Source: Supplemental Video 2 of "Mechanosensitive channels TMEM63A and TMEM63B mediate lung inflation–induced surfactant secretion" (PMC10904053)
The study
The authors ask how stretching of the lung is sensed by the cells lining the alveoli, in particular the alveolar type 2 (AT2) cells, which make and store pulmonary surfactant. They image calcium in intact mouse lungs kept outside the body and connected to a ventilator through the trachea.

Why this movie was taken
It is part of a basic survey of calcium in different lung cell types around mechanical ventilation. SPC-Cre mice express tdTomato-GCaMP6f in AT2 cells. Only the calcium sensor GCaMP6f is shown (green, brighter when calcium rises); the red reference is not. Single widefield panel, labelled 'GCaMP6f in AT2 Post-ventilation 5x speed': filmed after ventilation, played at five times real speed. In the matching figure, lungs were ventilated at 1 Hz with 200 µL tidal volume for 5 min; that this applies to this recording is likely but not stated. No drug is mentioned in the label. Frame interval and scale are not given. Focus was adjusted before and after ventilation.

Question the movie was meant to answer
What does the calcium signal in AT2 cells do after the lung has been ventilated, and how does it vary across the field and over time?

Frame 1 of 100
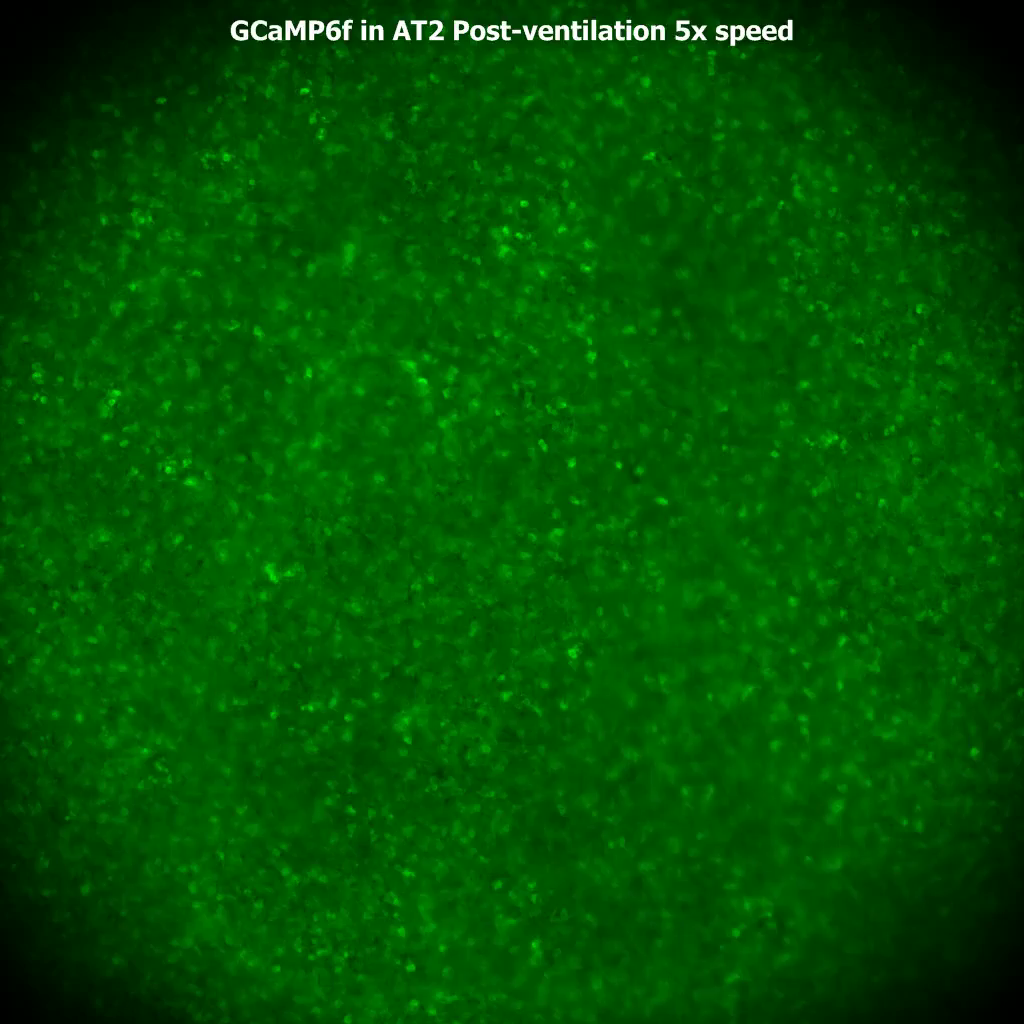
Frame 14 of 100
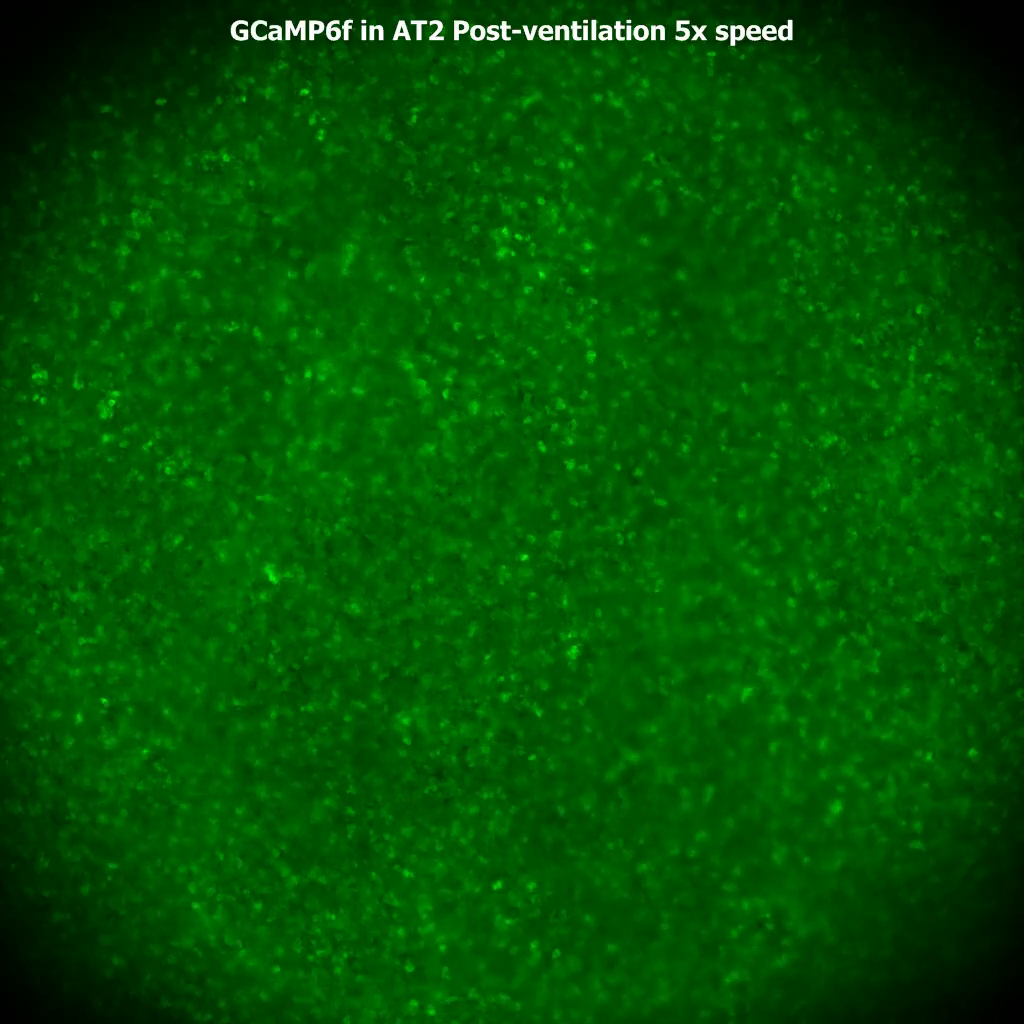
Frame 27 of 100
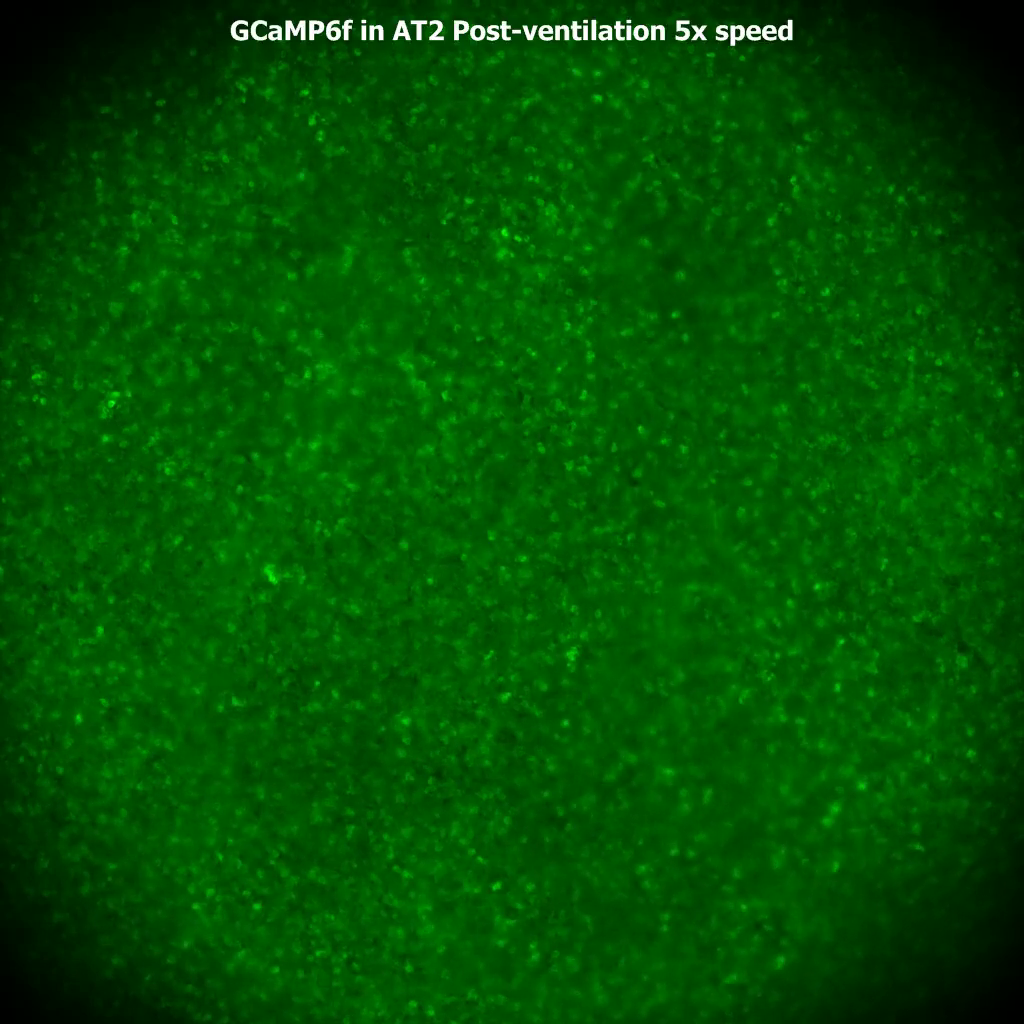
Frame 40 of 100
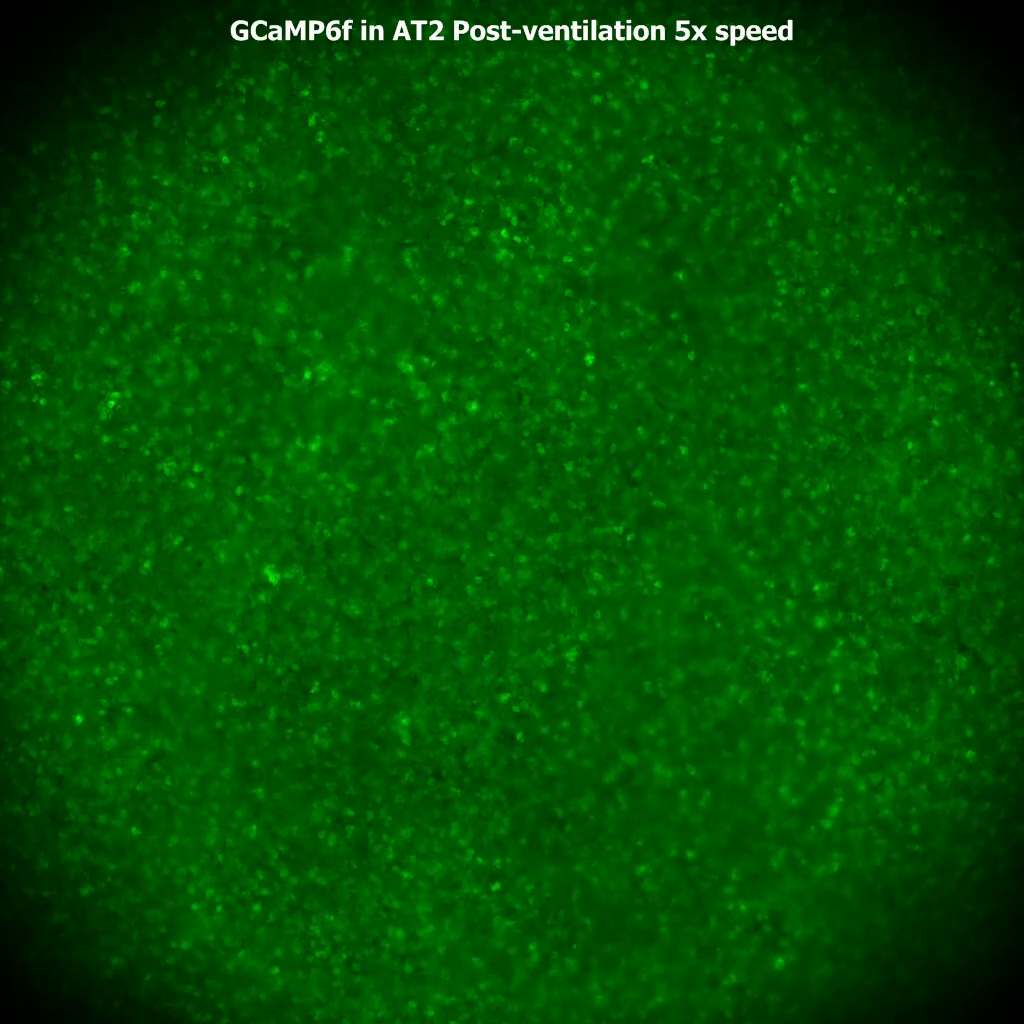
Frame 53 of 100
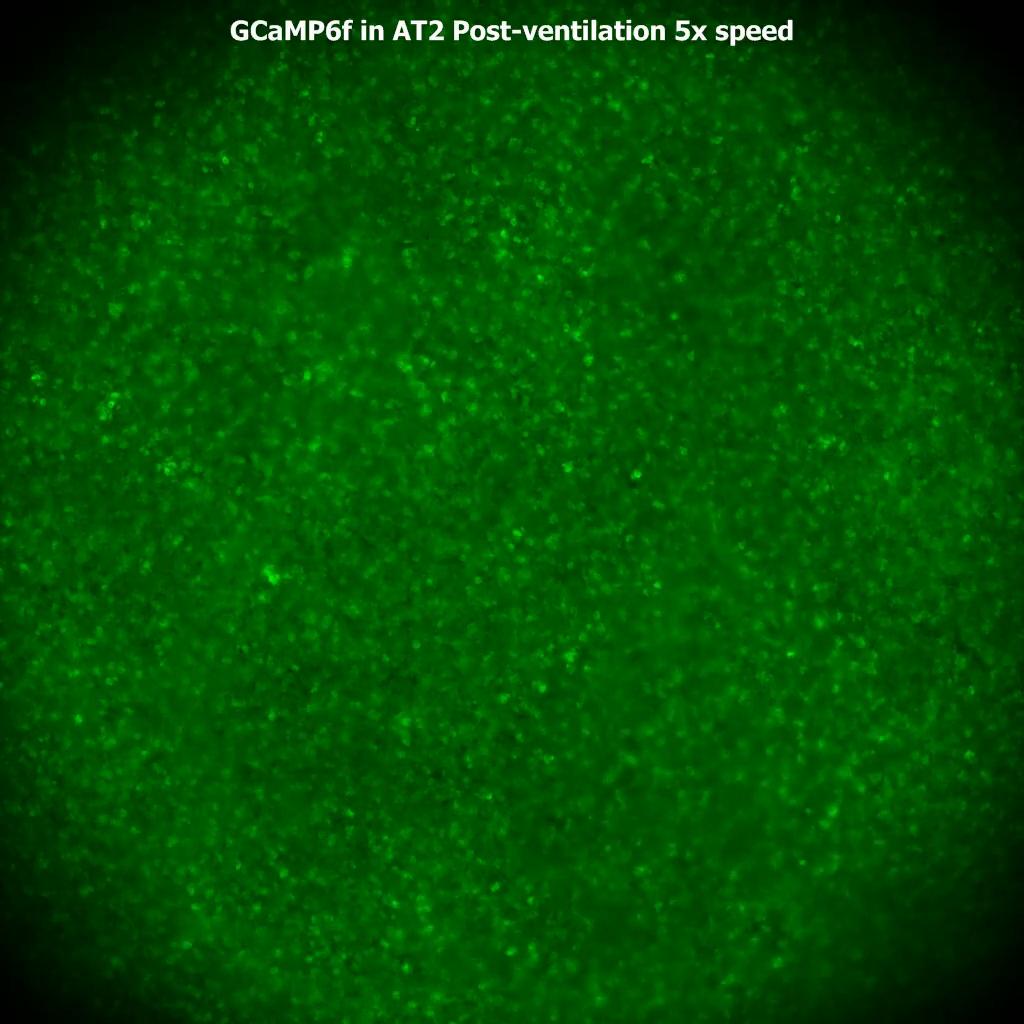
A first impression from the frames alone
One small AT2 group is active in three separate episodes at roughly similar spacing. Seen: my notes recorded this group's episodes from about frame 47 and frame 88. The close-ups show it was also bright in frames 1 to 14, faded by about frame 20, and was quiet until the second episode. It was then quiet again from about frame 66 to 85. The two measured onsets are about 41 frames apart. The first onset lies before the recording, which is compatible with a similar or longer interval. Inference: this may be a slow local oscillator, with a store-refilling or ATP-driven cycle shared by a few neighbours, rather than unrelated single responses. Only one full onset-to-onset interval is measured, so periodicity is a hypothesis. Other repeat firers have different intervals, for example about 34 frames for the cell left of and above the middle, so there is no field-wide clock.

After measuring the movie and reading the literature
One lung cell flashes repeatedly, with changing neighbours
After the lung was ventilated, one surfactant-making cell lit up with calcium three times while different neighbours joined in, which fits ordinary repeated firing and gives no good evidence of a shared local clock.

After ventilation many AT2 cells in this lung show calcium transients. The first reader picked a small clump right of centre and suggested a slow oscillator shared by a few neighbours.

What this movie cannot test comes first. It holds one full interval, so regularity is open. It contains no drug, so cause is open. Cells closer than about 10 px cannot be told apart: of 50 added pairs 8 px apart only 3 were resolved, against all 50 at 12 and 16 px.

The brightness changes are real. The core is bright at the start, dim by frame 25, steps up at frame 45, is dim by frame 75 and steps up again at frame 87. Nothing is clipped, sharpness shows no pulse and drift is smooth. The source of episode 1 lies 3.5 px from the other two, so it is less certain to be the same cell.

The clump does not act as one group. Of three resolved spots, only the core has three full-size episodes. The right one joins in episodes 1 and 2 and is silent in 3; the left one is nearly silent in 2 and strong in 3.

Two partner steps within three frames of the core do favour coupling: for this spot alone chance gives p 0.010. But the clump was found by searching, and correcting for the 86 repeaters brings this to about 0.90. Across the field, spots 10-22 px apart share onsets in 2.1% of cases against 3.9% in shuffles, and the test responds strongly when 10% of pairs are coupled artificially. The value is below the shuffle range, perhaps from background subtraction.

Spots with three or more onsets are no more regular than chance at three thresholds, although two-onset intervals run longer than a simple dead-time null (p 0.0004-0.010). A longer recovery time would fit; that is untested.

Repeat firing is also seen in 8 of 163 active spots in the AT1/partial-AT2 post-ventilation movie and 1 of 8 in the jGCaMP7s movie. Neither the pre-ventilation nor the apyrase movie shows any, but speeds differ and detection was checked only before ventilation, where 100 of 100 added events were recovered.

The paper already plots single AT2 cells spiking repeatedly and unevenly after inflation (Supplemental Figure 2A), and its drug tests point to ATP, P2Y receptors and PLC. AT2 oscillations after hyperinflation are reported in PMC9529882 too. What survives is one repeat-firing AT2 cell of a kind already shown; a shared oscillator is unsupported but not excluded here.

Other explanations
1. Local shared oscillator or local ATP puff: about 10%. For: partner steps within 3 frames of the core at both detected onsets, uncorrected p 0.010; joint decline in episode 1. Against: right spot silent in 3, left nearly silent in 2; 0.90 after correction for searching; no local excess across the field. Gap26 did not change the share of spiking cells in the paper, which does not test synchrony.
2. Regular single-cell oscillator in the core, without sharing: not testable; one full interval. It overlaps with the best explanation. In the field, spots with three or more onsets have median CV 0.153 (6 spots; null 0.078-0.367), 0.129 (8; 0.086-0.389) and 0.318 (14; 0.134-0.365) at three thresholds: none outside chance. Two-onset intervals are longer than a null with an 18-frame dead time (medians 45.5-47 against 40; KS p 0.0004-0.010). This is against purely random timing; a longer recovery time would explain it, but that is untested.
3. Focus or drift: about 3%. Against: steps at single spots beside silent ones, steady sharpness, smooth drift.
4. Video compression: makes timing coarse and could exaggerate simultaneity; does not create the episodes.
5. Whole clump is one cell and blur: unlikely for right and left spots, 16 px away and firing without each other; possible for the upper spots.

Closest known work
PMC10904053 (source; opened): nearest. Same lungs and sensor, repeated uneven spikes in single AT2 cells plotted in Supplemental Figure 2A. Left over: only the unproved idea that a few neighbours form a unit.
PMC9529882 (opened at passages): 15 s hyperinflation of live mouse alveoli induces AT2 cytosolic Ca2+ oscillations, blocked by the store-release inhibitor xestospongin C; differs in confocal dye imaging and mitochondrial question.
PMC12890529 (opened at passages): hyperinflation-induced Ca2+ oscillations in alveolar epithelium, and Cx43 communication with sessile macrophages; not about AT2 groups.
Ashino 2000 and Ichimura 2006 (interalveolar Ca2+ signalling) were seen only in reference lists and not read, so prior reports of coupled neighbours are not checked.

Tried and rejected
Focus or drift as cause: rejected. Synchrony from 6 to 80 px: no excess at any distance; pairs under 10 px not testable. Periodicity at three thresholds: not outside chance. A preferred 41-frame interval: at the main threshold 26% of two-onset intervals lie in 36-46 frames against 20% by chance; not tested for significance. Real time per frame not readable; median spike half-width of 16 frames beside Figure 1C suggests roughly 0.15 s, an inference. Onsets per 10 frames fall late (69 to 23), partly an edge effect. A check returned no output; its tests were rerun in checks. jGCaMP7s and apyrase movies, only viewed at first, are now measured.

